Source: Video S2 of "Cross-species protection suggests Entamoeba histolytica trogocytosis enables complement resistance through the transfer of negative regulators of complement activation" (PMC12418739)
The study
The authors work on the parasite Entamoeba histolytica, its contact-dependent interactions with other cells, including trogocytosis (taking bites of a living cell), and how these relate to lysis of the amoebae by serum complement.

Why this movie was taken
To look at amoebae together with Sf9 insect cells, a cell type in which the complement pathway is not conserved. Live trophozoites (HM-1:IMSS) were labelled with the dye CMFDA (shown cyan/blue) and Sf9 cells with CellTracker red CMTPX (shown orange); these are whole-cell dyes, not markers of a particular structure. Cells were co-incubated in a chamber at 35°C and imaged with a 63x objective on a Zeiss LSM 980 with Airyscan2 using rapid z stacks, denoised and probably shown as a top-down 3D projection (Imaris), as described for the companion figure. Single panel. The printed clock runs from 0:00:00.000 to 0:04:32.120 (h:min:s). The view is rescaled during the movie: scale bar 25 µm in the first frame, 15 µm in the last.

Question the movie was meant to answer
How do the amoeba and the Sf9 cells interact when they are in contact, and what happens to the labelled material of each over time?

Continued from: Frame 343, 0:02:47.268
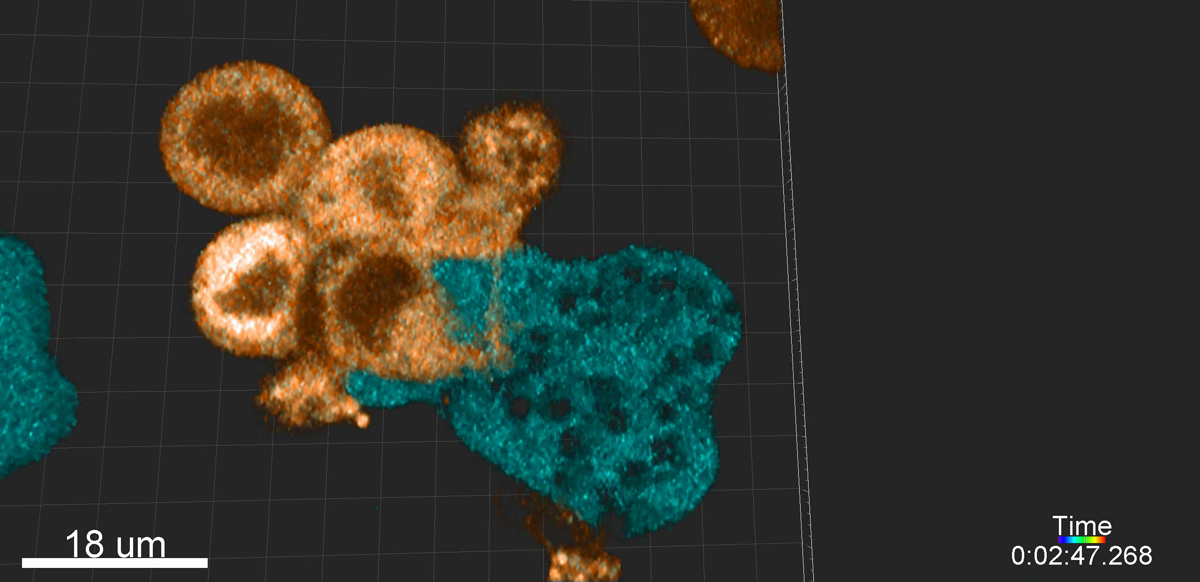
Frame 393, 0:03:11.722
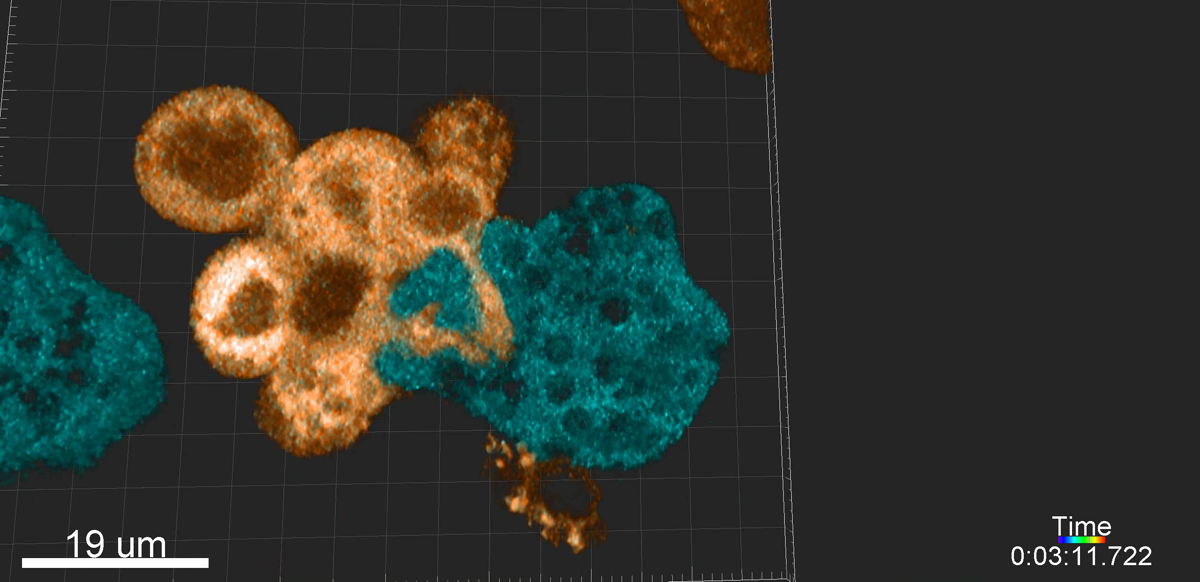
The amoeba still holds both Sf9 cells, but the second nip is opening rather than closing. The thin CMTPX-labelled strand thickens to about 2–3 µm, mostly by 2:59, and joins the neighbouring cell to the held cell's tongue. My earlier idea that spreading cytoplasm was squeezing it shut now looks doubtful: depth drift probably hid part of it, although Sf9 cytoplasm could also have flowed in.

The finger becomes a CMFDA island ringed by Sf9 material, presumably still joined to the amoeba above or below the strand. From about 3:03 a CMTPX wedge notches it, so its tip is probably folding around Sf9 cytoplasm. The lower arm thickens, and no bite visibly separates.

Away from the contact, the amoeba rounds up, then pushes out a new lobe from about 3:03. The second amoeba advances to within a few micrometres of the cluster, without clear contact. The "debris-like" body fills out, so it is probably an Sf9 cell previously caught near its edge. The held cell keeps its dye.

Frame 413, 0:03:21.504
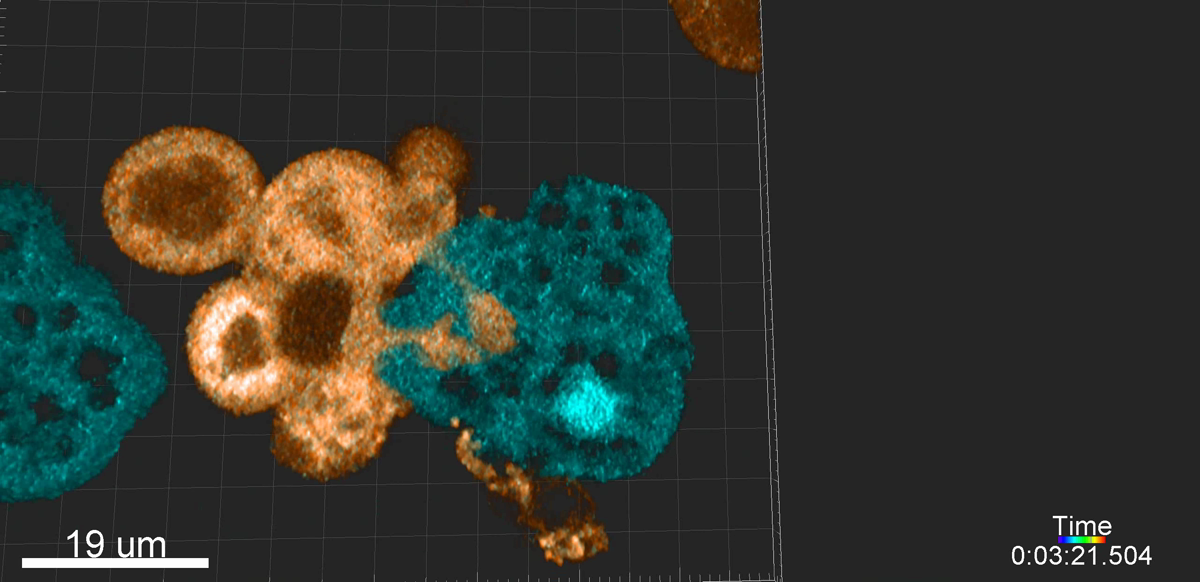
The amoeba is squeezing the second strand again and gathering Sf9 cytoplasm into a knob at its inner end. The CMTPX-labelled strand from the neighbouring cell thins from about 2–3 µm to 1 µm, mainly after 3:16, while its broad foot becomes an oval about 4 by 6 µm. The knob still connects to both this strand and the held cell's ragged tongue, so no bite has separated. Actin probably narrows the necks, but similar knobs were lost earlier, and depth drift could contribute.

The finger rejoins the amoeba's body across the fading strand, supporting my view that the "island" was never detached.

A CMFDA-rich patch reappears from 3:13 and brightens into a compact area about 5–6 µm wide among the vacuoles by 3:18. Its size would fit the amoeba's nucleus entering the sampled depth, but without a nuclear marker that is a guess. The second amoeba stays a few micrometres from the cluster, and the held cell keeps its dye.

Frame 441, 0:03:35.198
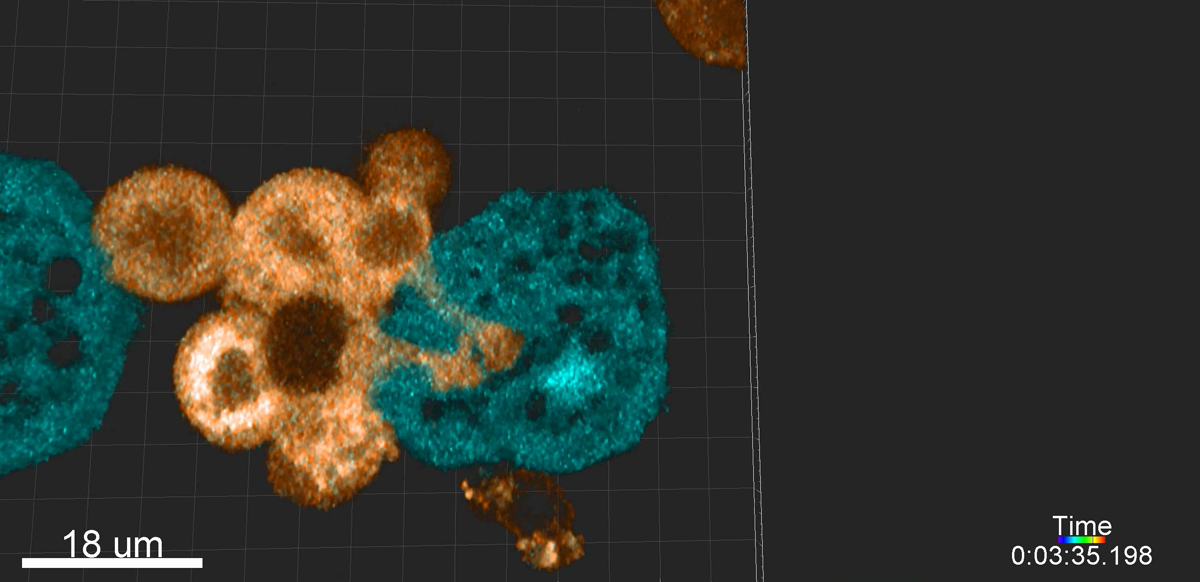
The second amoeba now makes apparent contact with the cluster's outermost Sf9 cell, while the first still has not finished a bite. The second amoeba's pointed front broadens into a blunt edge that moves along that cell, and by 3:35 the two margins meet. Gal/GalNAc lectin could now engage, but no arm or cup is visible. The Sf9 profile narrows from about 16 to 14 µm, mostly after 3:32, too smoothly for a bite and probably through depth drift.

In the first amoeba, the CMTPX-labelled knob compacts to about 4 µm by 3:28 and persists, still touching the held cell's tongue. Its strand to the neighbouring cell becomes clearer and thicker from about 3:30, so the latest squeeze did not cut it; actin may be loosening there, or more of the strand has entered the sampled depth.

The CMFDA-rich patch stays compact until about 3:32, then dims and shrinks, as a nucleus leaving the sampled depth would. The amoeba's notched outer flank fills in. The held cell keeps its dye.

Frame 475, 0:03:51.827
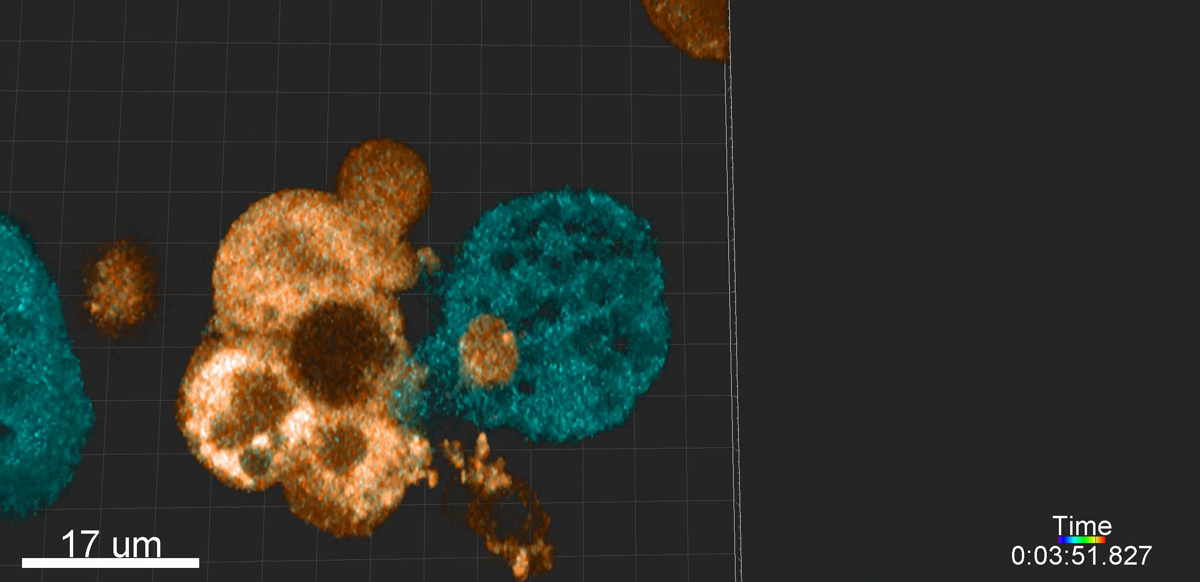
The amoeba now holds a separate-looking piece of Sf9 cytoplasm, the best evidence so far for a completed bite. The strand to the neighbouring cell and the tongue to the held cell fade between 3:38 and 3:43. The two-lobed CMTPX-labelled remnant then rounds by about 3:46 into a body about 5 by 7 µm that persists within the CMFDA-filled cytoplasm. Actin-driven scission into a trogosome would explain this, and the rounding fits a membrane-bound piece released from tension.

A neck at another depth is still possible, because the sampled depth probably changed too: the outermost Sf9 profile shrinks from about 14 to 7 µm while nuclear profiles widen in the cluster.

The amoeba's finger and lower arm blur away, and its body rounds up. By 3:49 a gap opens on one side, but CMFDA wisps still bridge to the held cell, so it may be partly disengaging. The second amoeba's margin leaves its Sf9 cell with no visible bite, making that contact brief or only apparent. The held cell keeps its dye.

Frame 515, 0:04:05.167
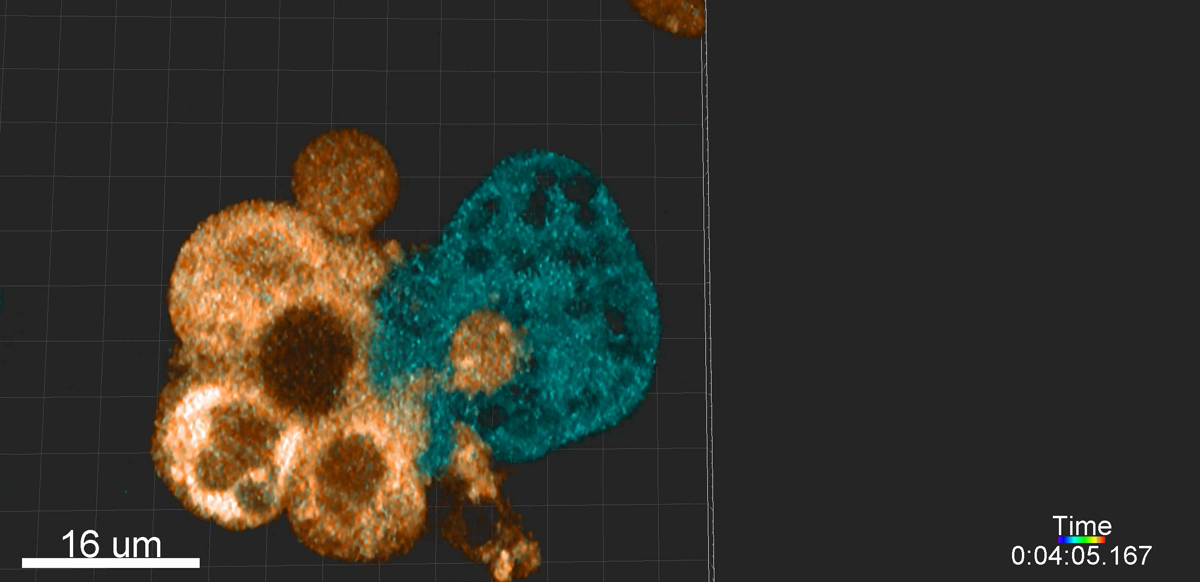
The amoeba is pressing back against the Sf9 cluster rather than letting go. CMFDA-filled cytoplasm closes the gap from about 3:56 and by 4:05 forms two broad arms against the held cell and its neighbour. Actin-driven spreading probably contributes, but nuclear profiles in the cluster widen too, so the earlier "disengaging" may partly have been arms outside the sampled depth.

The CMTPX-labelled body stays intact at about 6 by 7 µm, as a trogosome would. From about 3:55 a CMTPX bead about 1 µm wide sits at its contact-facing edge, and from about 4:01 a pointed tongue of Sf9 cytoplasm emerges between the arms and by 4:05 nearly meets that bead. Tongue, bead and body then lie almost in line. That may be a persisting neck coming into the sampled depth, the beaded remnant of one, or a fresh pull, so scission is again uncertain.

The amoeba stretches from about 24 to 28 µm, mainly after 3:56, and tapers away from the contact, with large vacuoles gathering at that end. The second amoeba moves off and leaves the view by about 4:03, with no visible bite. The Sf9 cell it had approached fades by 3:59, probably through depth drift; the held cell keeps its dye.

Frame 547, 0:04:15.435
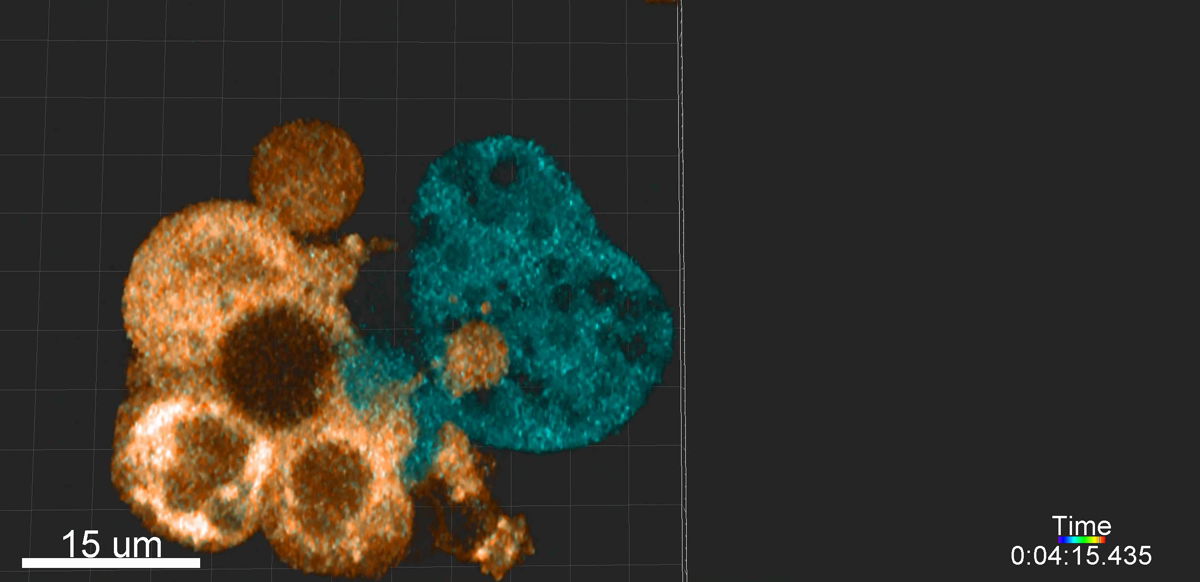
The amoeba appears to be stretching the neck of its bite into a fine thread while drawing back from part of the contact. By 4:08 the pointed Sf9 tongue narrows to a CMTPX-labelled thread about 1 µm wide that runs through the small bead to the ingested-looking body, so my earlier "completed bite" was probably premature. From about 4:10 gaps open on both sides of the bead, and by 4:14 no continuous link is visible. Actin-driven constriction and pulling could be severing it. However, the body's own profile shrinks over the same seconds, from nearly 7 to about 5 µm, so the thread may partly have left the sampled depth. Two CMTPX specks beside the body, faintly present since before this stretch, stand out more clearly now and could be small fragments.

The amoeba's upper arm dims from about 4:11, leaving a gap and a small attachment at the held cell, while the lower arm persists. The held cell's nuclear profile widens, so depth drift may exaggerate this retreat. A short CMTPX spur now exposed on the Sf9 edge could be a tether from earlier pulling.

Away from the contact, the amoeba bulges into a broad flank lobe by 4:13, where vacuoles now appear, consistent with redirected cytoplasm. The held cell keeps its dye.

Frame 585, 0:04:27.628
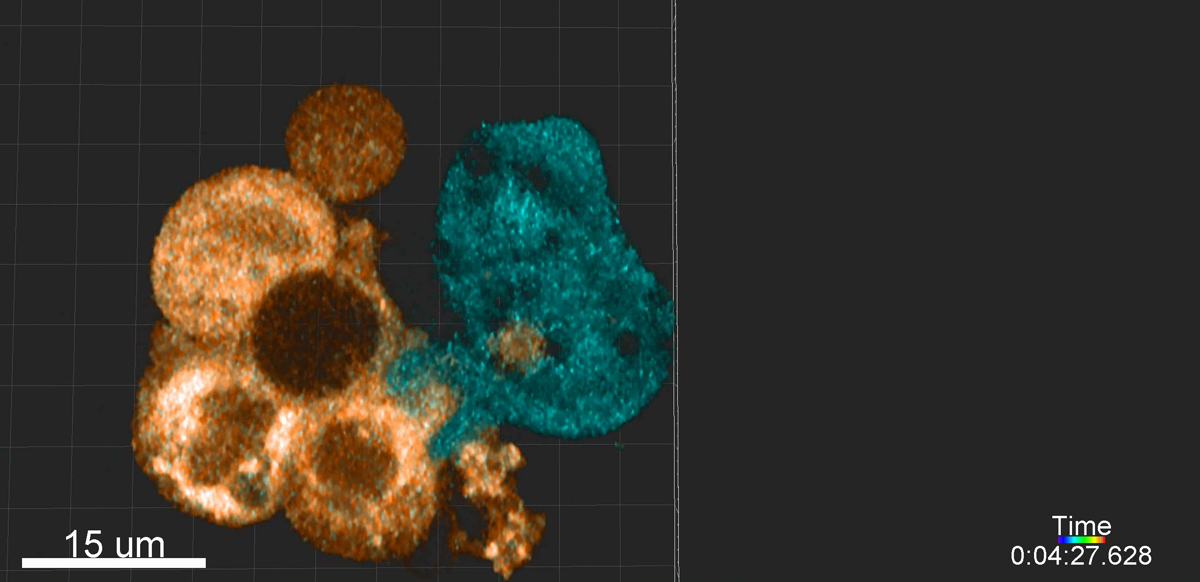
The amoeba now holds the Sf9-derived body with no visible tether, which again fits a bite cut free into a trogosome. No thread reappears, and CMFDA-filled cytoplasm occupies the space between the body and the contact. Actin-driven scission could explain this, but the CMTPX-labelled body also dims and shrinks from about 5 to 3.5 µm as the held cell's nuclear profile widens. Changing depth probably contributes, and could hide a neck; digestion seems less likely within 12 seconds. The two nearby specks fade by about 4:19 along with the body's outer part, so they have probably left the sampled depth and their nature stays unknown.

The amoeba has not let go: its two short arms still straddle a blunt Sf9 protrusion, perhaps the start of another nip. Away from the contact, its upper end squares off into a blunt lobe from about 4:23, and a CMFDA-rich patch grows inside by 4:27, possibly the nucleus again. The bitten cells keep their dye.

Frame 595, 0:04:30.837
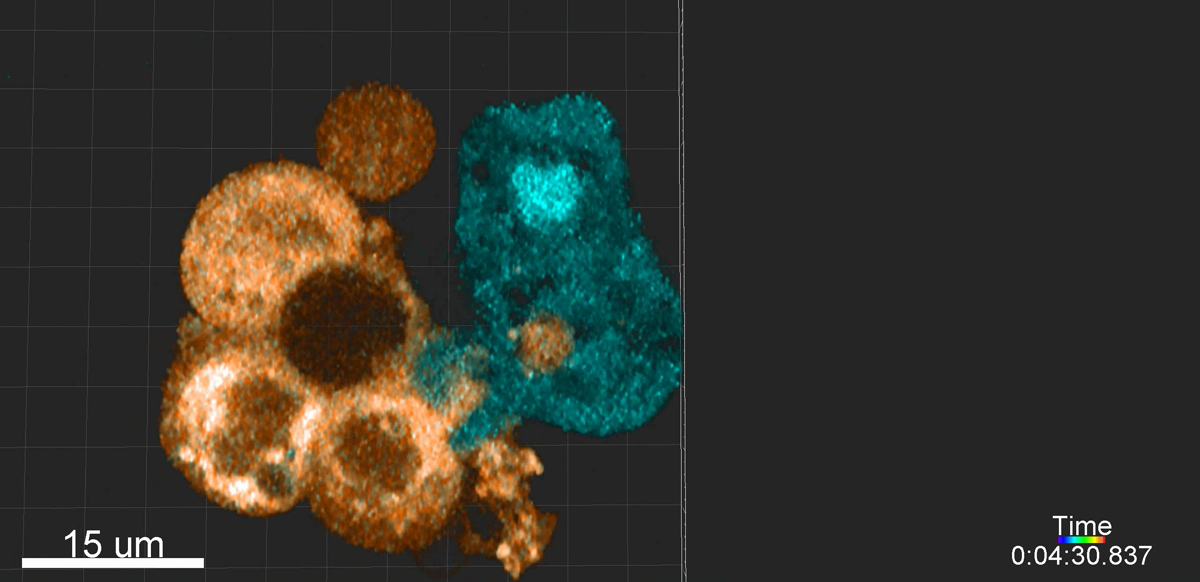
The amoeba keeps the Sf9-derived body inside while pushing its opposite end away from the contact. The CMTPX-labelled body grows and brightens from about 3.6 to 4.5 µm, still with CMFDA-filled cytoplasm between it and the Sf9 cells. This recovery within three seconds shows that its earlier dimming was mostly a change of depth rather than digestion. The missing tether is therefore not yet convincing: a thread was last seen when the body's profile was wider than 6 µm, and this depth may miss it. A trogosome remains the best reading. A small CMTPX speck reappears at the body's contact-facing edge, perhaps a fragment or thread remnant.

The amoeba lengthens by about 2 µm as its blunt far lobe advances and becomes notched, probably by cytoplasmic flow into two small fronts. The CMFDA-rich patch brightens sharply by 4:29 and becomes a compact area about 6 µm wide, matching the size and brightness of its earlier appearances. One recurring structure such as the nucleus, entering the sampled depth, would explain this without proving it.

Its two arms still straddle the Sf9 protrusion, so adhesion persists, but no new bite forms. The bitten cells keep their dye.

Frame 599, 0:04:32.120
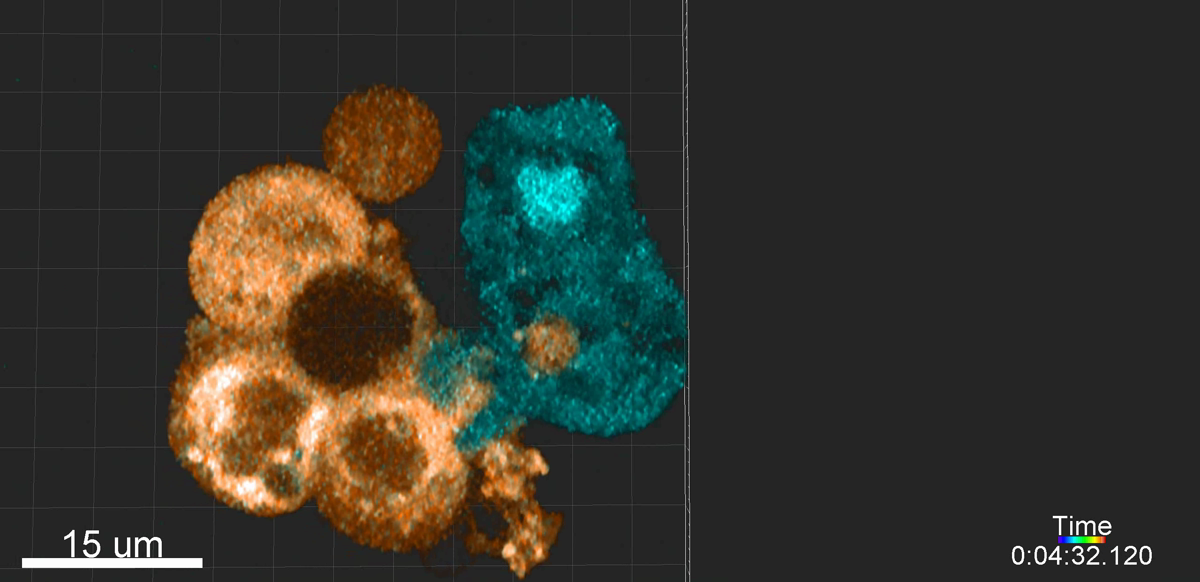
The amoeba ends the movie still attached to the Sf9 cluster, with the Sf9-derived body inside it and no visible change in either over this last second. The CMTPX-labelled body stays about 4.5 µm wide with its small speck alongside, the two arms still straddle the Sf9 protrusion, and the CMFDA-rich patch and far lobe keep their shapes. Even fine detail is unchanged while all the cells shift together, so this is one z stack redrawn from a slightly turned view. The stillness therefore neither shows that flow has paused nor adds independent evidence that the tether is cut.

Overall, this amoeba repeatedly pulled Sf9 cytoplasm into tongues and knobs, lost some, and probably internalised one piece by trogocytosis, although scission was never seen directly. The bitten cells still hold their dye, so nibbling has not visibly lysed them within four and a half minutes. Whether the amoeba displays Sf9 membrane proteins or resists complement cannot be judged from these whole-cell dyes.

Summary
*Entamoeba histolytica* feeds by trogocytosis. In other work, it attaches largely through its Gal/GalNAc lectin, then uses actin to draw in pieces of living cells, often through a narrow tunnel that precedes closure of the trogosome (PMC8616307, PMC5524646). Here one trophozoite repeatedly pulled cytoplasm from what look like two Sf9 cells.

At 0:00 two projections straddled an Sf9 cell, with a CMTPX-labelled tongue between them. The tongue rounded into a knob of nearly 6 µm on a neck of about 1 µm by 1:18. The neck then reopened to more than 3 µm by 1:51 while the knob kept its shape; after 1:56 the knob shrank and was gone by about 2:08. A second strand, apparently from a neighbouring cell, was nearly pinched off around 2:00–2:12, then reopened, faded and returned while the amoeba's finger stayed wedged between the cells. From about 3:46 a rounded body lay within the amoeba. A thread reached it at about 4:08 but no continuous link was visible from 4:14, and the body remained at 4:32.

Meanwhile, the amoeba kept redirecting cytoplasm into lobes away from the contact. Actin probably drove the pulling, but it was not labelled, and depth drift blurred several events.

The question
The movie answers this partly. It clearly shows the amoeba gripping Sf9 cells and drawing their labelled cytoplasm into its outline as tongues and knobs (0:00, 1:54, 2:47). A CMTPX-labelled body within CMFDA-filled cytoplasm (3:51 to 4:32) makes one completed bite likely, but scission was never seen directly. The thread vanished while the body's own profile was shrinking, so a neck could lie outside the sampled depth. Separate CMTPX specks of about 1 µm or less inside the amoeba, some present from the first frame, are probably smaller or earlier meals.

The bitten Sf9 cells kept their dye throughout, so they did not visibly lyse. The amoeba kept its CMFDA, and transfer of that dye into Sf9 cells was not established; one Sf9 cell already had a CMFDA-tinged centre at the start, clear of the amoeba. The dyes and the four-and-a-half-minute span cannot show display of Sf9 membrane proteins, complement resistance or digestion.

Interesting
1. The amoeba seems to abandon bites. The first knob's neck widened for about half a minute before the knob disappeared by 2:08 with no matching internal body, so cup closure may be reversible or limited by Sf9 cortical tension. Confidence is moderate because of depth drift. Imaging labelled actin and Sf9 membrane in complete volumes, with Sf9 cortical tension altered, would test this.

2. One amoeba seems to run two nips at once, with its finger splitting neighbouring Sf9 cells (1:54, 2:47). Wedging may expose more surface to bite. Confidence is moderate, since both strands could come from one cell. Differently coloured Sf9 cells would settle their origin, and comparing clustered with isolated cells would test whether wedging helps.

3. A CMFDA-rich patch about 6 µm wide appears in the amoeba three times (about 0:50–1:40, 3:15–3:37 and 4:28–4:32), each time with similar size and brightness, as one structure passing in and out of the sampled depth would. It may be the nucleus, where thiol-reactive dye could concentrate, or a dye-rich vacuole. Confidence is moderate to low. A live DNA stain or a tagged nuclear protein would distinguish these.

